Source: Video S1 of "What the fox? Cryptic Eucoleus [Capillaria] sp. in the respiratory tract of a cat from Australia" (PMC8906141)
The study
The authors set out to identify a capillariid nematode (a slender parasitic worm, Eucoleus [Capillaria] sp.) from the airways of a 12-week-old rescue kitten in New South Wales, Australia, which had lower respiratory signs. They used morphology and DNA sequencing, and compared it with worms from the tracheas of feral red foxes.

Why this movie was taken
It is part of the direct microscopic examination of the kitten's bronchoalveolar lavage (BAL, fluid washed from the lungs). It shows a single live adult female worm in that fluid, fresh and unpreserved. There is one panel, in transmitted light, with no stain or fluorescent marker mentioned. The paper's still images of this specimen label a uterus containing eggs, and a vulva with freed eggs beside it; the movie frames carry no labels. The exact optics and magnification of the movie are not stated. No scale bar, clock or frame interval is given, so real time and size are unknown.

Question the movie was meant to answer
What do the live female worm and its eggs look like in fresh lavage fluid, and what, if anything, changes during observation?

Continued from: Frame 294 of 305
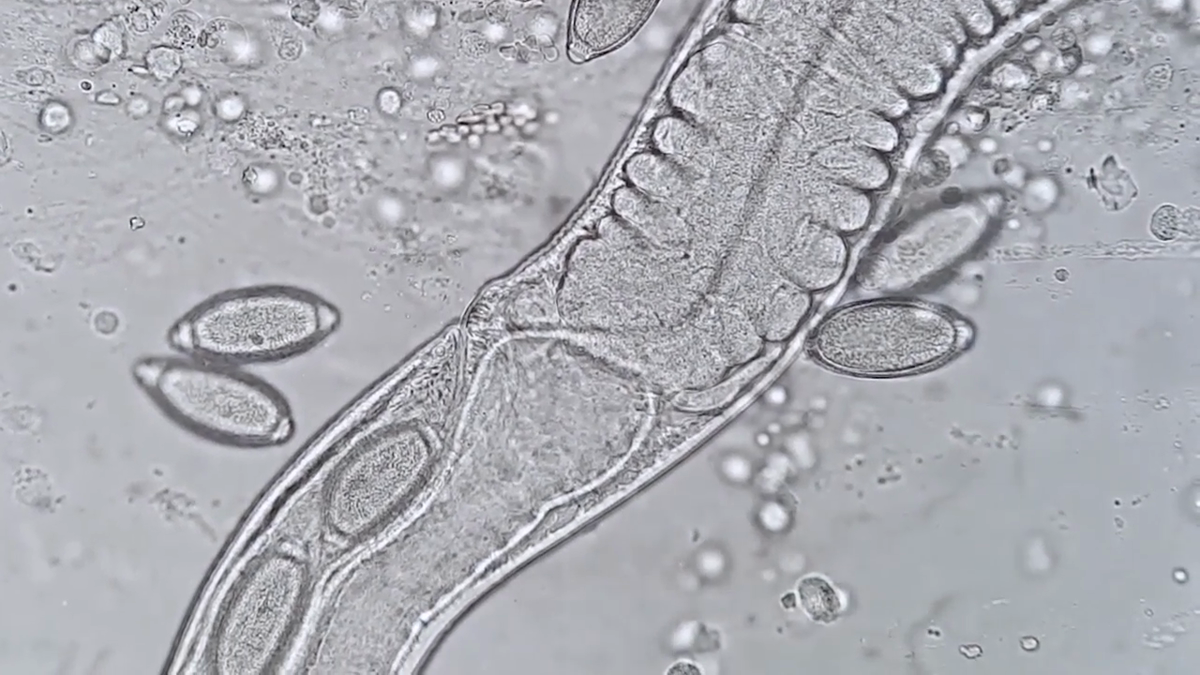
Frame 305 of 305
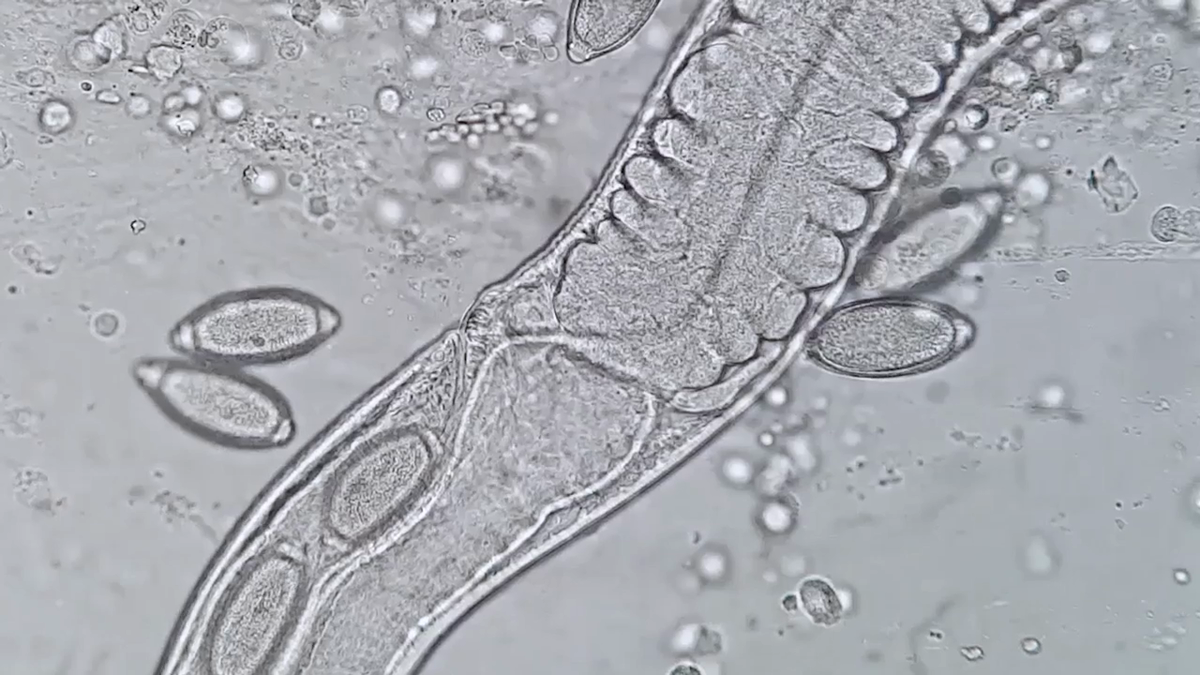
The female ends the movie still holding her next egg, and her hind stretch swings only slightly further toward the vulval side. Her vulva, leading egg and front of the intestine ease a little further tailward together, beyond the drift of the debris. The vulval-side stichosome margin keeps lengthening slightly, so the contraction that had drawn the vulva headward is probably relaxing. The second egg still moves toward the vulval side with the hind body wall. Body width stays nearly constant, so this is the tail end of the same slow bend. Either body-wall muscle tone or leverage from the unseen hind body could still cause it.

The leading egg gains nothing clear on the vulva, and the second egg does not close the gap. The leading egg's straight-line distance to the vulva has fallen by only about a tenth of its length during the long bend, which the curving path alone could explain. My earlier suggestion that laying was continuing as a series is therefore not borne out: only one egg is released in this movie. Her uterine muscle is probably between pushes, but the film ends too soon to tell. The laid eggs remain together, with plugs and granular contents unchanged, so no embryonation or shell damage is visible.

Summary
A female capillariid stores plugged eggs in single file and lays them through a vulva near the junction of her stichosome-lined oesophagus and intestine. Real times are unknown, so I use frame numbers. From frame 1 to about 120 she stays quiet, with her leading egg's front pole resting in the vulval gap. From about 121 her body slides slightly tailward, and from about 125 the egg creeps forward past the rear lip by nearly a fifth of its length. It then shoots out between about 137 and 141, striking an older egg and pushing it aside. Probably vaginal or uterine muscle, helped by body pressure, pushes until the outlet yields; the muscles themselves are not resolved. The next egg gains less than a tenth of its length on the vulva by 172, then stalls. From about 164, and mainly from 177 to 242, she draws her vulval region headward. From 177 to 268 the vulval-side margin of her hind stichosome shortens by about a quarter while the dorsal margin lengthens by only about 7%. The bend at the junction straightens and then reverses, as her hind stretch swings toward the vulval side. Contraction of vulval-side body-wall muscle explains this best, though leverage from the unseen hind body may contribute. After about 268 the vulva eases tailward again by roughly an eighth of an egg's length. No second egg is laid.

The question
The movie answers this partly. It clearly shows the female's stichosome, oesophagus, intestine, vulva and retained eggs (frames 1, 188, 305). Free eggs have thick shells, two polar plugs and granular contents without a visible larva, consistent with unembryonated eggs. It also clearly shows change: she moves and lays one egg (127, 140, 146), then bends without laying again (188, 242, 305). She was therefore alive, with working egg-laying machinery in lavage fluid. The movie cannot give absolute egg size, laying rate or muscle mechanism, because scale and timing are missing and muscle is not resolved. It shows neither her ends nor enough shell detail to identify the species.

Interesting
First, the outlet releases one egg while its follower moves less and the gap between them widens (127–141). This could mean that a short, muscular vagina, as described in other capillariids (PMC4273703), squeezes behind one egg at a time and so meters them. I am confident of the single release but unsure of the mechanism. High-speed imaging of several layings, with muscle labelled by phalloidin in fixed worms, would test it.

Second, laying follows the start of a small body slide within a few frames, without shortening of the vulval-side stichosome margin, yet the much larger shortening and bending later (177–268) expels nothing. Body movement alone therefore seems insufficient, and a separate uterine push or outlet opening may be needed. In C. elegans the egg-laying circuit, when active, is phased with body bends (PMC5142809), so coupling remains possible here. One event makes this tentative. Timed recordings of many females, with serotonin or levamisole added, could show whether body movement and laying are coupled.

Third, wispy material appears at the vulva just after laying (about 150) and later follows it as a granular cluster. It could be uterine secretion that lubricates or coats eggs, or merely airway mucus and debris. My confidence in secretion is low. Filming washed females in clean medium, then staining or doing proteomics on the material, would distinguish these.

